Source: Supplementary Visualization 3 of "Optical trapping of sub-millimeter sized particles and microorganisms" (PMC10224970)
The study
The authors build an optical trap from a single 830 nm laser beam that is loosely focused by a lens, passes through the sample, and is reflected back through a low-NA objective to a tighter focus travelling the opposite way. They test it in liquid on plastic beads and on living microorganisms of different sizes and shapes.

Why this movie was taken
It is the test on a large, non-spherical living organism, the single-celled alga Micrasterias waris, about 250 µm across, in water. No genetic change or fluorescent marker is described; the image is greyscale transmitted light, in one panel. Objectives are 10×, NA 0.25; total laser power for this setup is given as about 100 mW (67 mW from the lens side, 33 mW from the objective side). Printed arrows and labels mark the alga, as the object in the trap, and one particle that is not in the trap. Whether this is the front or side view, the frame interval and the playback speed are not stated. No scale bar or clock is visible in the frames supplied.

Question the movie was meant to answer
How do the position and orientation of the alga in the laser beams behave over time, compared with other material in the same liquid?

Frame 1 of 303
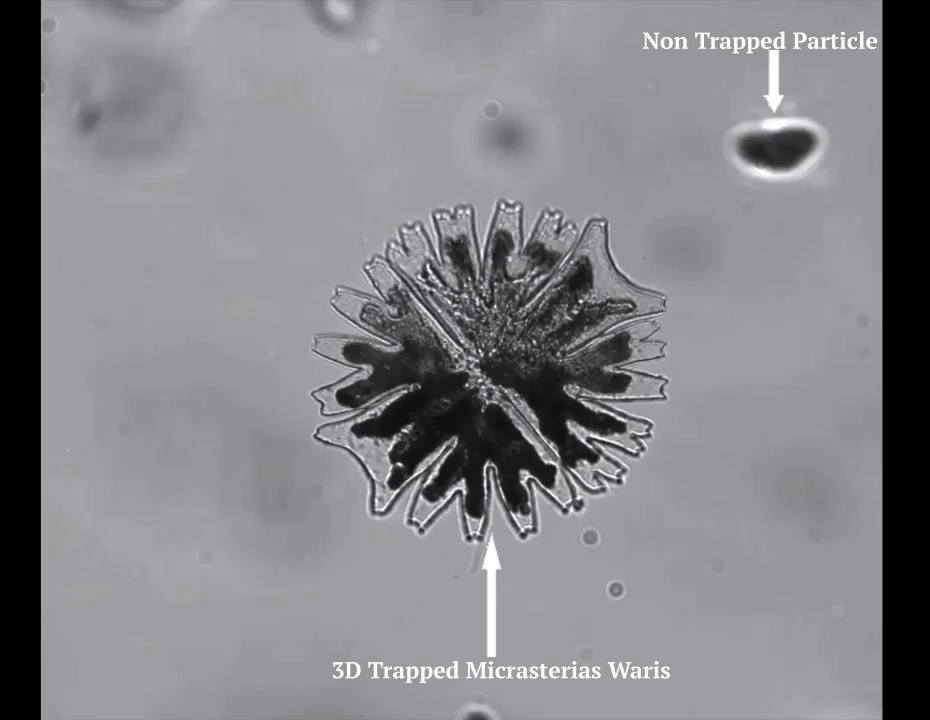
Micrasterias is a single flat desmid cell built from two mirror-image semicells. They meet at a narrow isthmus, where the nucleus normally sits, and a deep cleft separates them on either side. Here the cleft crosses the cell diagonally, and each semicell carries a broad, notched polar lobe flanked by branching lateral lobes. The rigid wall fixes this outline, so any change in it should mean that the cell has turned or tilted rather than changed shape.

The chloroplasts absorb the transmitted light and look dark. One semicell is densely filled, though its lobe tips are clear; the other is patchier and granular around its middle. That could reflect a younger semicell or stress, and one frame cannot decide between them.

Desmids lack flagella in vegetative life and glide only slowly by secreting mucilage, so drift and rotation in open water should be mostly passive. Chlorophyll absorbs little at 830 nm, which should limit heating. The experiment asks whether refraction and scattering of the opposed beams can hold so large and uneven a body against flow, gravity and torque.

The alga now lies broad face to the viewer, with its lobe edges sharp, while the labelled free particle is blurred and haloed, probably at another depth. Holding itself is not yet shown.

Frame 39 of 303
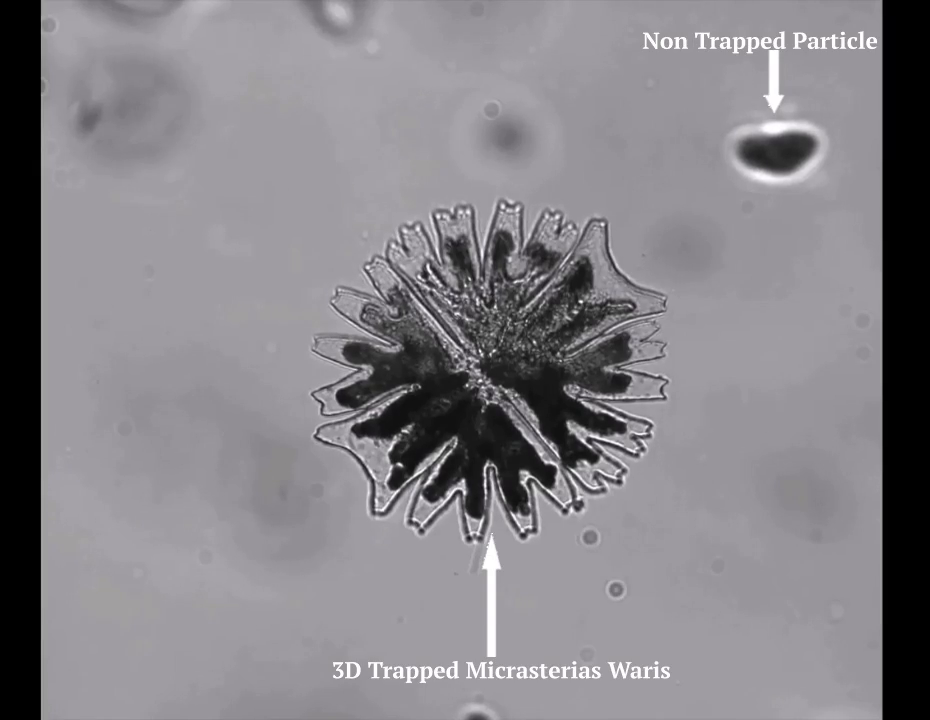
The alga holds its place and angle to within a few tenths of a micrometre while the labelled free particle begins to creep. The particle moves about 2.4 µm, or 1% of the alga's width if that is 250 µm, and keeps its outline. Several larger blurred bodies move the same way, but small specks elsewhere in the field, some beside the alga's lobe tips, move about 2 µm in the opposite direction. Specks that small are probably carried by the water, so one shared flow cannot explain everything. The particle may be sinking through a weak counterflow, or riding a layer of liquid at another depth that moves the other way; the direction of gravity is not given.

Staying still amid both motions fits optical restraint of the alga but is weak evidence. A large flat desmid lying on glass, or stuck there by its own mucilage, would also stay still. Many of the small rings do not move at all and are probably dirt on the optics or chamber walls.

The chloroplasts keep their arrangement, with no visible retraction from the lobes, so no gross stress response to the light appears over this interval.

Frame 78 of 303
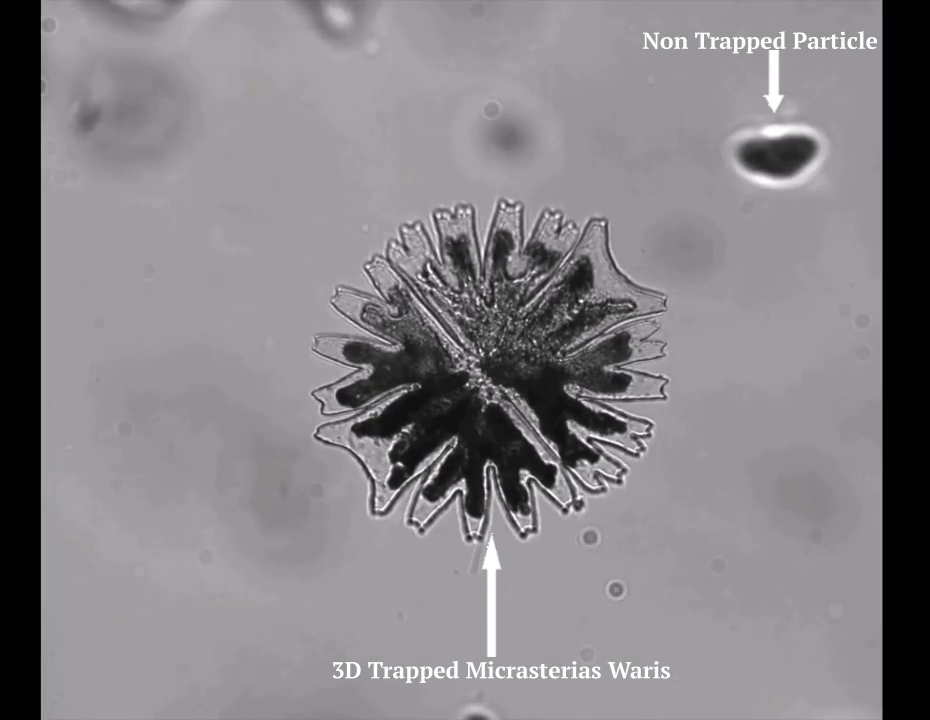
The alga is still being held, or is at rest, with no sign that it is gliding or turning: its lobe tips and the cleft stay within about half a micrometre of their places and keep their sharpness. The free particle moves about another 1% of the alga's width, roughly 2.4 µm if the cell is 250 µm across. It goes away from its label in one direction and with little change in outline.

A body tens of micrometres long diffuses very slowly in water, so this one-way creep points to settling or flow rather than Brownian motion. The small specks keep moving the other way by roughly 2 µm, in the same direction at widely separated places. Shared passive transport explains that better than independent swimming, so the water around the alga is probably drifting opposite to the particle. The alga follows neither, so it resists both, by the trap or by contact with a surface.

The chloroplast lobes still reach the same distance into the arms, and the granular area near the isthmus looks unchanged. Fine cytoplasmic streaming, known in living desmids, is not resolved here, so the movie does not establish how active the cell is.

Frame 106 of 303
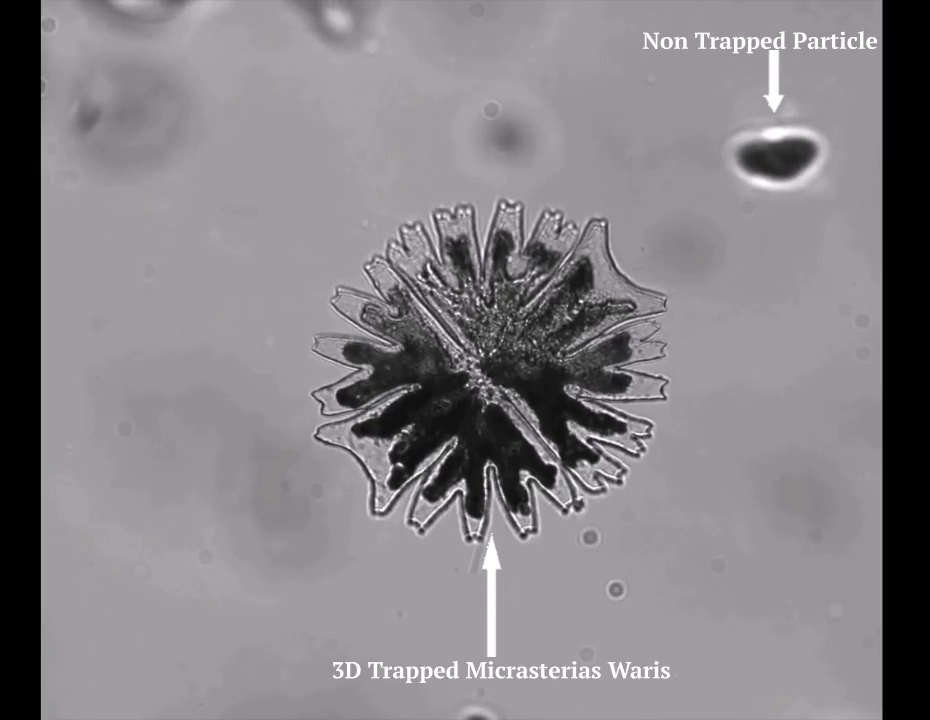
The alga stays at rest in the same broadside pose, with lobe tips, cleft and chloroplast arms in place to within a few tenths of a micrometre, while the free particle keeps creeping the same way. The particle covers about 1.7 µm if the cell is 250 µm across, the same rate per frame as before. Such steadiness suggests a constant weak drive rather than a passing disturbance.

The small specks continue in the opposite direction, so water flow near the alga is an unlikely drive for the particle. Settling through a weak counterflow would fit. A compact body some 50 µm long and a few percent denser than water should sink at tens of micrometres per second, so free settling requires slowed playback or a particle only slightly denser than the liquid. Flow that reverses with depth, or sliding along a surface, remains possible.

Because all these motions are slow, they test the hold on the alga only lightly. Optical restraint still fits, but so does contact with the chamber wall.

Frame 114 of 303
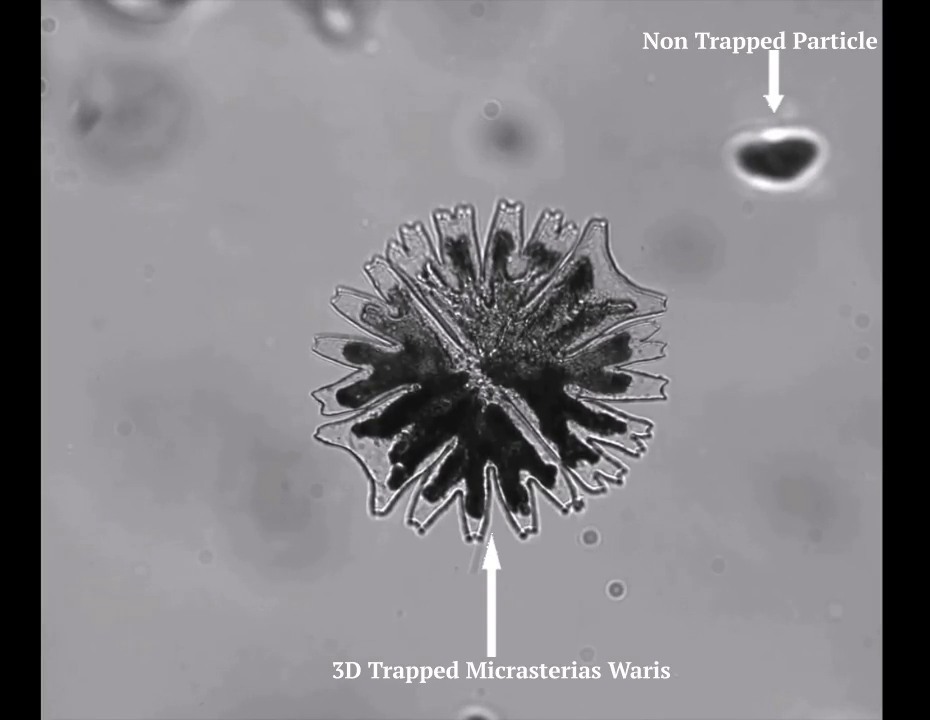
The alga does not visibly respond over this short interval. Its lobe tips, cleft and chloroplast arms keep their places and focus, so the cell has neither moved nor tilted detectably. The free particle moves at most a fraction of a micrometre further in the same direction, if the alga is 250 µm across. That is close to the limit of what can be measured here, so it fits the earlier slow creep but cannot show whether the rate has changed.

The particle also keeps its orientation, but this does not separate sliding from rolling along a surface: over so small a distance, a body tens of micrometres wide would roll only a degree or two. The interval therefore adds no stronger test of the hold on the alga, and optical restraint and wall contact both remain possible.

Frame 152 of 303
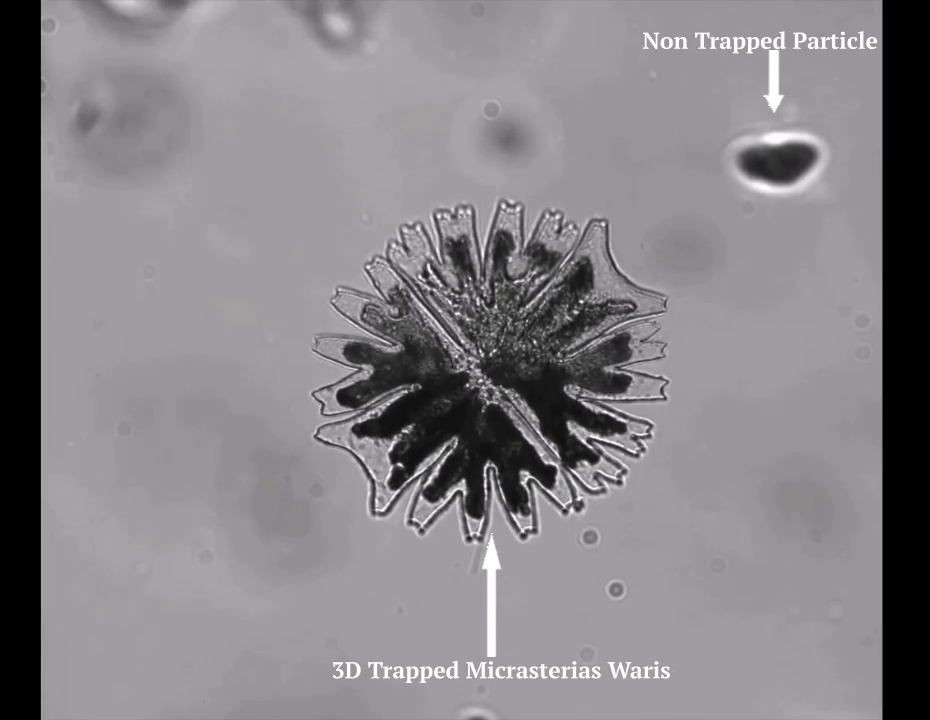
The alga still holds its position and pose while the free particle moves steadily past. The particle advances about 2.6 µm in the same direction, if the alga is 250 µm across, at the pace it has kept from the start, so its drive appears constant. Its outline, length and orientation are essentially unchanged, so it slides or sinks without measurable rolling. The specks in the water move 2-3 µm the opposite way.

The alga is not perfectly rigid in its pose. Since the start its outline has lengthened along the drift axis by nearly 0.2%, about 0.4 µm, without widening. The wall cannot plausibly stretch along one axis this quickly, so a slight tilt toward the fully broadside position, by at most about 3 degrees, is a likely cause. The chloroplast arms reach just as far into the lobes.

The alga thus resists both drifts with only sub-micrometre movement of its own, but the movie still cannot separate optical restraint from resting on, or sticking loosely to, a surface.

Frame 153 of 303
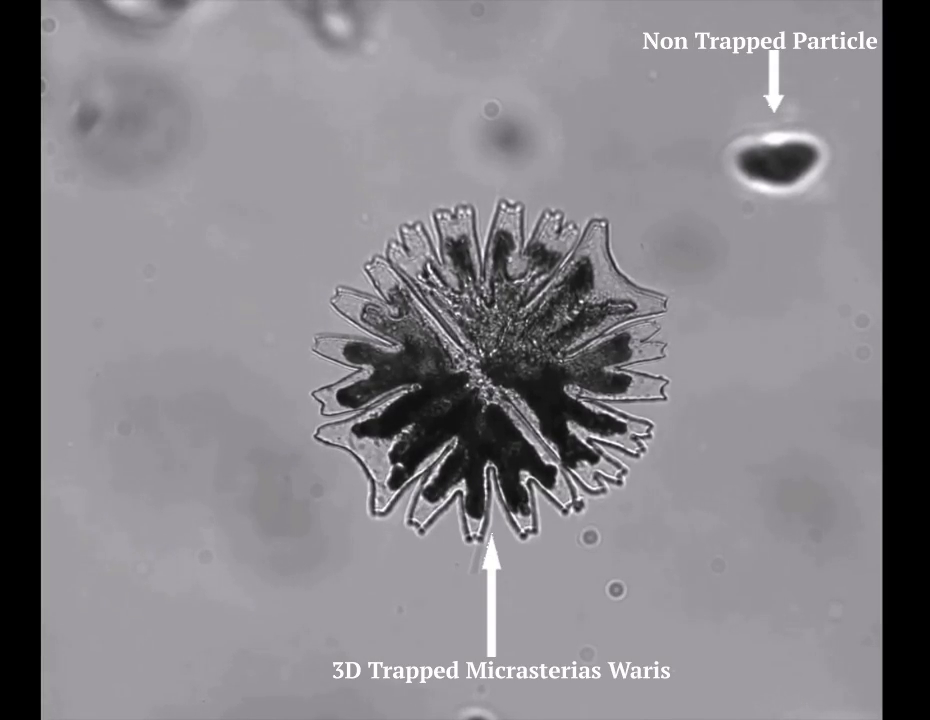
The alga does not visibly change over this single frame step. Its lobe tips, cleft and chloroplast arms keep their places and sharpness, so the cell makes no sudden jump, turn or tilt. The free particle also shows no clear movement. At its recent pace of about 2.6 µm in 38 frames, it should advance less than 0.1 µm here, too little to see, so its apparent rest does not mean the drift has stopped.

With no detectable drift to resist, this step adds nothing to the choice between optical restraint of the alga and contact with a surface.

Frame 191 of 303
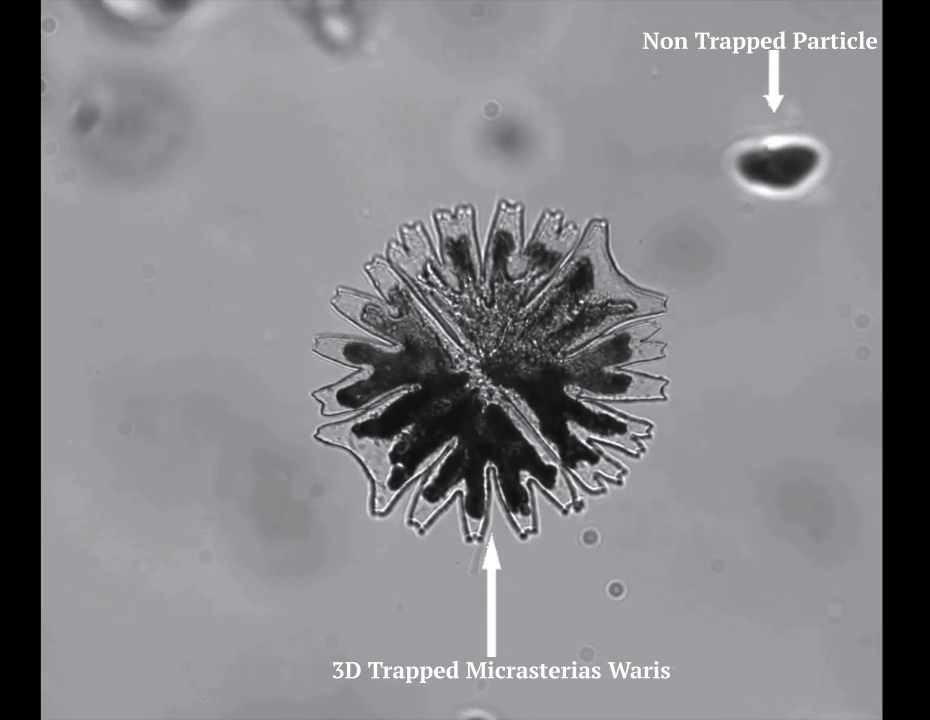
The alga keeps both its place and its in-plane angle while the free particle drifts on. The particle moves about 2.4 µm further in the same direction, if the cell is 250 µm across, without any obvious jump. Its length, width and orientation do not change measurably, so there is no good evidence that it rolls or turns. Rolling over that distance would turn a body of this size by only about 5 degrees, which a profile view could miss. The small specks continue the other way by about 2 µm.

The alga's in-plane angle has stayed within about a tenth of a degree of its starting value, and its lobe tips remain equally sharp on all sides, as expected if it resists torque as well as drift. Its very slow lengthening along the drift axis continues, consistent with a slight tilt. Balanced optical forces could provide that resistance, but so could the broad face lying on, or stuck by mucilage to, a wall. Its chloroplast arms show no visible retraction.

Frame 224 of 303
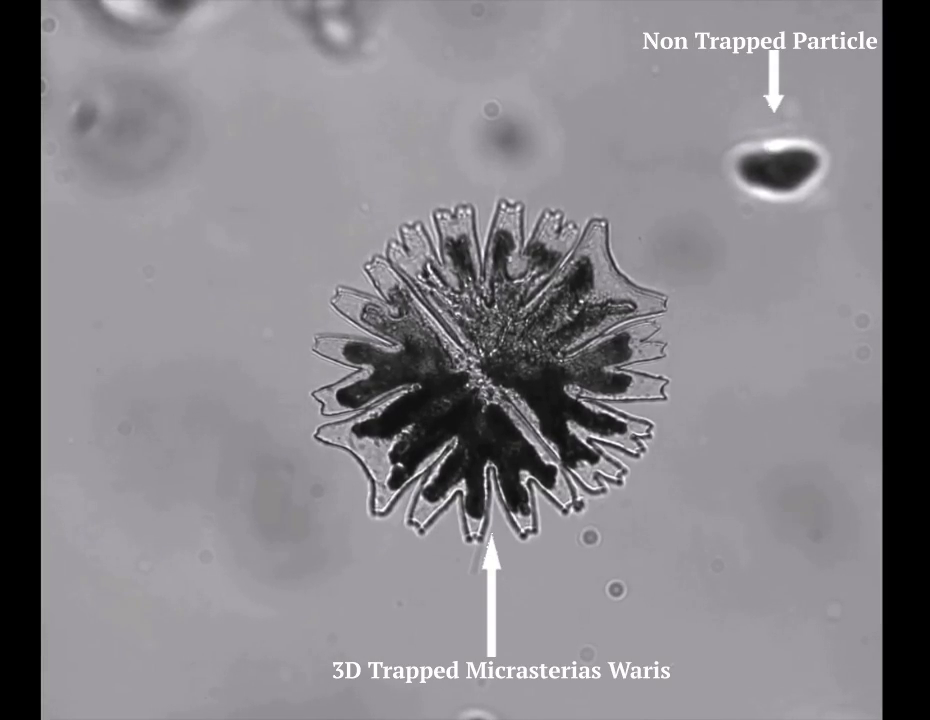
The alga stays put, broad face to the viewer, while the free particle keeps drifting. The particle moves roughly 2 µm further in the same direction if the cell is 250 µm across, with no visible jump, which brings its total to about 14 µm. Its profile does not change measurably. The specks in the water again move the opposite way by 1-2 µm.

The alga itself wanders by only a tenth or two of a micrometre, slightly more than the fixed rings do. That hints that it is not rigidly fixed, although a small vibration or loose wall contact could do the same. Diffusion offers no clear test: a body this size should move only a few tenths of a micrometre in ten seconds, about as much as is seen, and the real time is unknown. Switching off the beam and watching for release would distinguish trap from wall, but nothing seen so far does. Its chloroplast arms remain extended, with no gross sign of stress.

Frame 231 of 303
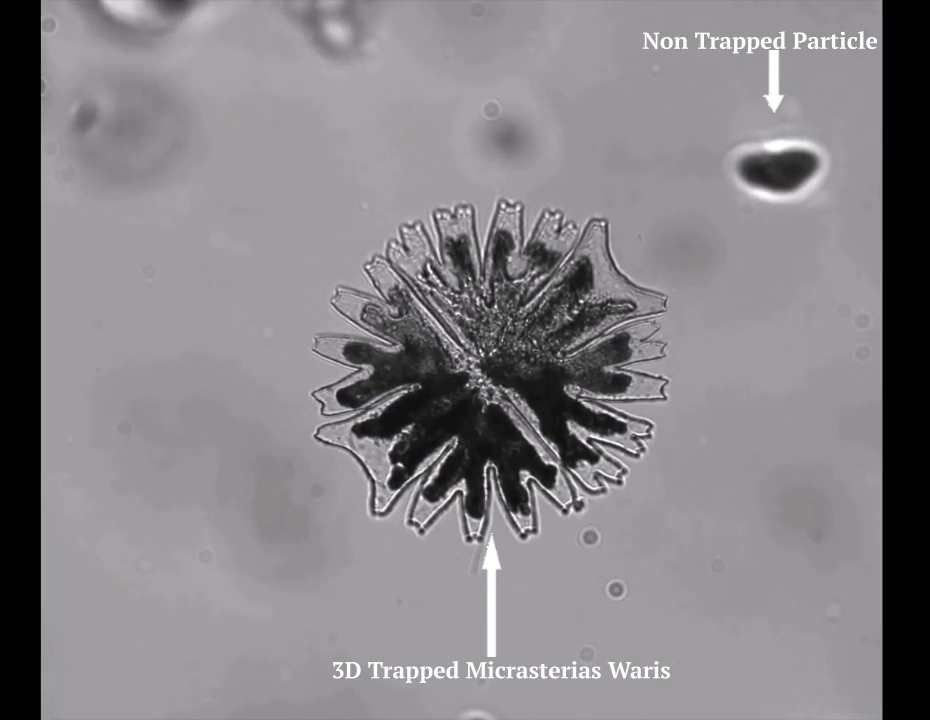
The alga does not visibly respond over these seven frames: its lobe tips, cleft and chloroplast arms keep their places and sharpness, so the cell has not detectably drifted, turned or tilted. The free particle moves at most about half a micrometre further in its usual direction if the cell is 250 µm across. That matches its recent pace but is near the limit of measurement. Its angular lower margin and upper notch hold their form, so any tilt is too slow to see here.

The unchanged chloroplasts say little about whether the cell senses the beam. In other green algae, such as *Mougeotia*, chloroplast reorientation takes minutes and is driven mainly by red and blue light, so a quick response to 830 nm would not be expected even in a healthy cell. Whether the trap or a surface holds the alga remains unresolved.

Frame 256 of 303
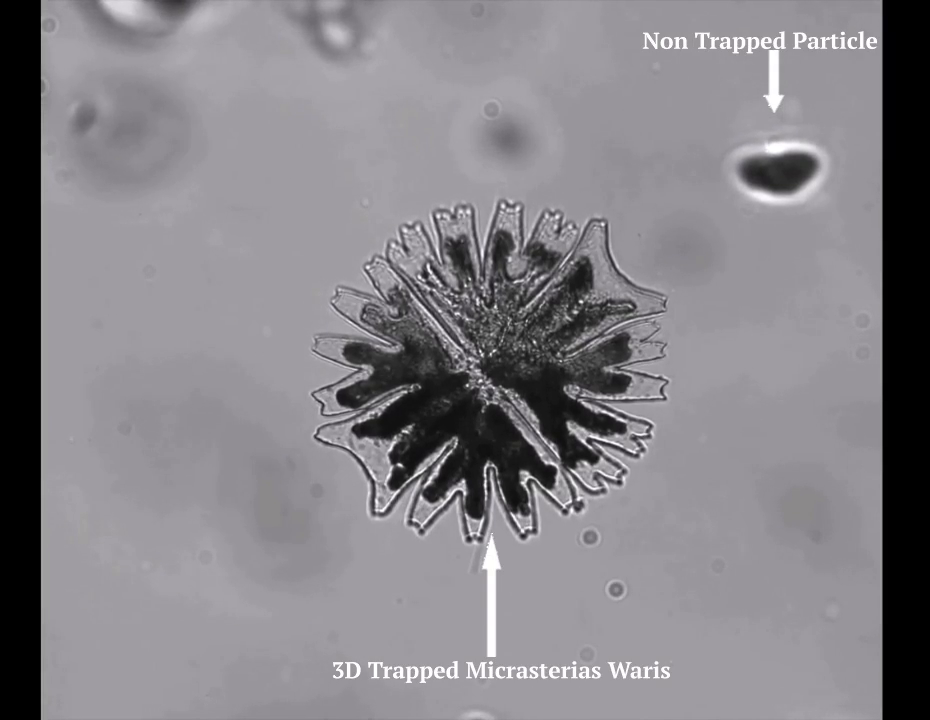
The alga remains at rest in its broadside pose while the free particle creeps on. The particle moves roughly 1.6 µm in the same direction, if the cell is 250 µm across, in small gradual steps, bringing its total to about 16 µm. Its outline does not change measurably. The alga's lobe tips, cleft and chloroplast arms shift by no more than about 0.2 µm, while the small specks in the water keep moving the opposite way.

A rough force estimate shows how little this demands. The specks suggest that the water moves about as slowly as the particle. If playback is near real time, drag from such a flow on a disc this size would be only a few piconewtons, whereas 100 mW of light could plausibly supply tens. The cell's submerged weight, probably hundreds of piconewtons if it is a few percent denser than water, would be much the harder load. The trap could therefore easily resist the flow, but so could a wall, and support against gravity is not shown here.

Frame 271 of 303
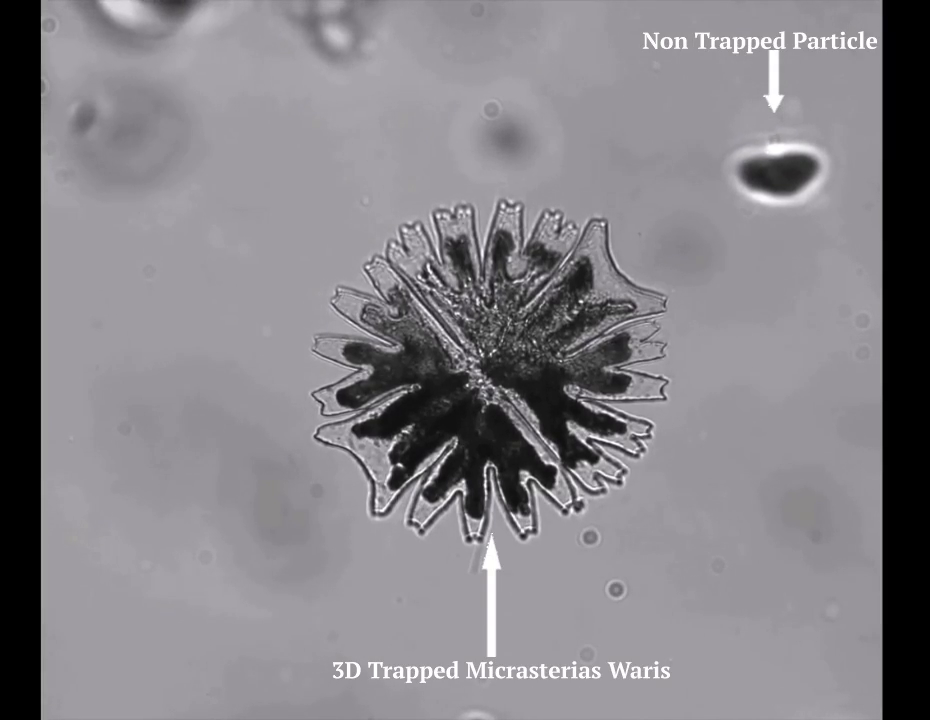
The alga stays broadside and does not detectably move, turn or tilt, while the free particle creeps a little under 1 µm further in the same direction, if the cell is 250 µm across. That matches its recent pace, so whatever drives the drift is still acting weakly. The alga's lobe tips, cleft and chloroplast arms keep their places and focus.

A small grey feature gradually becomes visible just above the particle's notch as the halo moves away. It could be a fixed speck on the optics or chamber being uncovered, or a bit of debris trailing the particle. Neither reading implies that the particle turns, and its outline keeps the same shape.

The alga's steadiness remains the firm observation. Since the particle shows no measurable rotation, there is little evidence that the liquid applies any torque for the alga to resist, and trap and wall contact remain undistinguished.

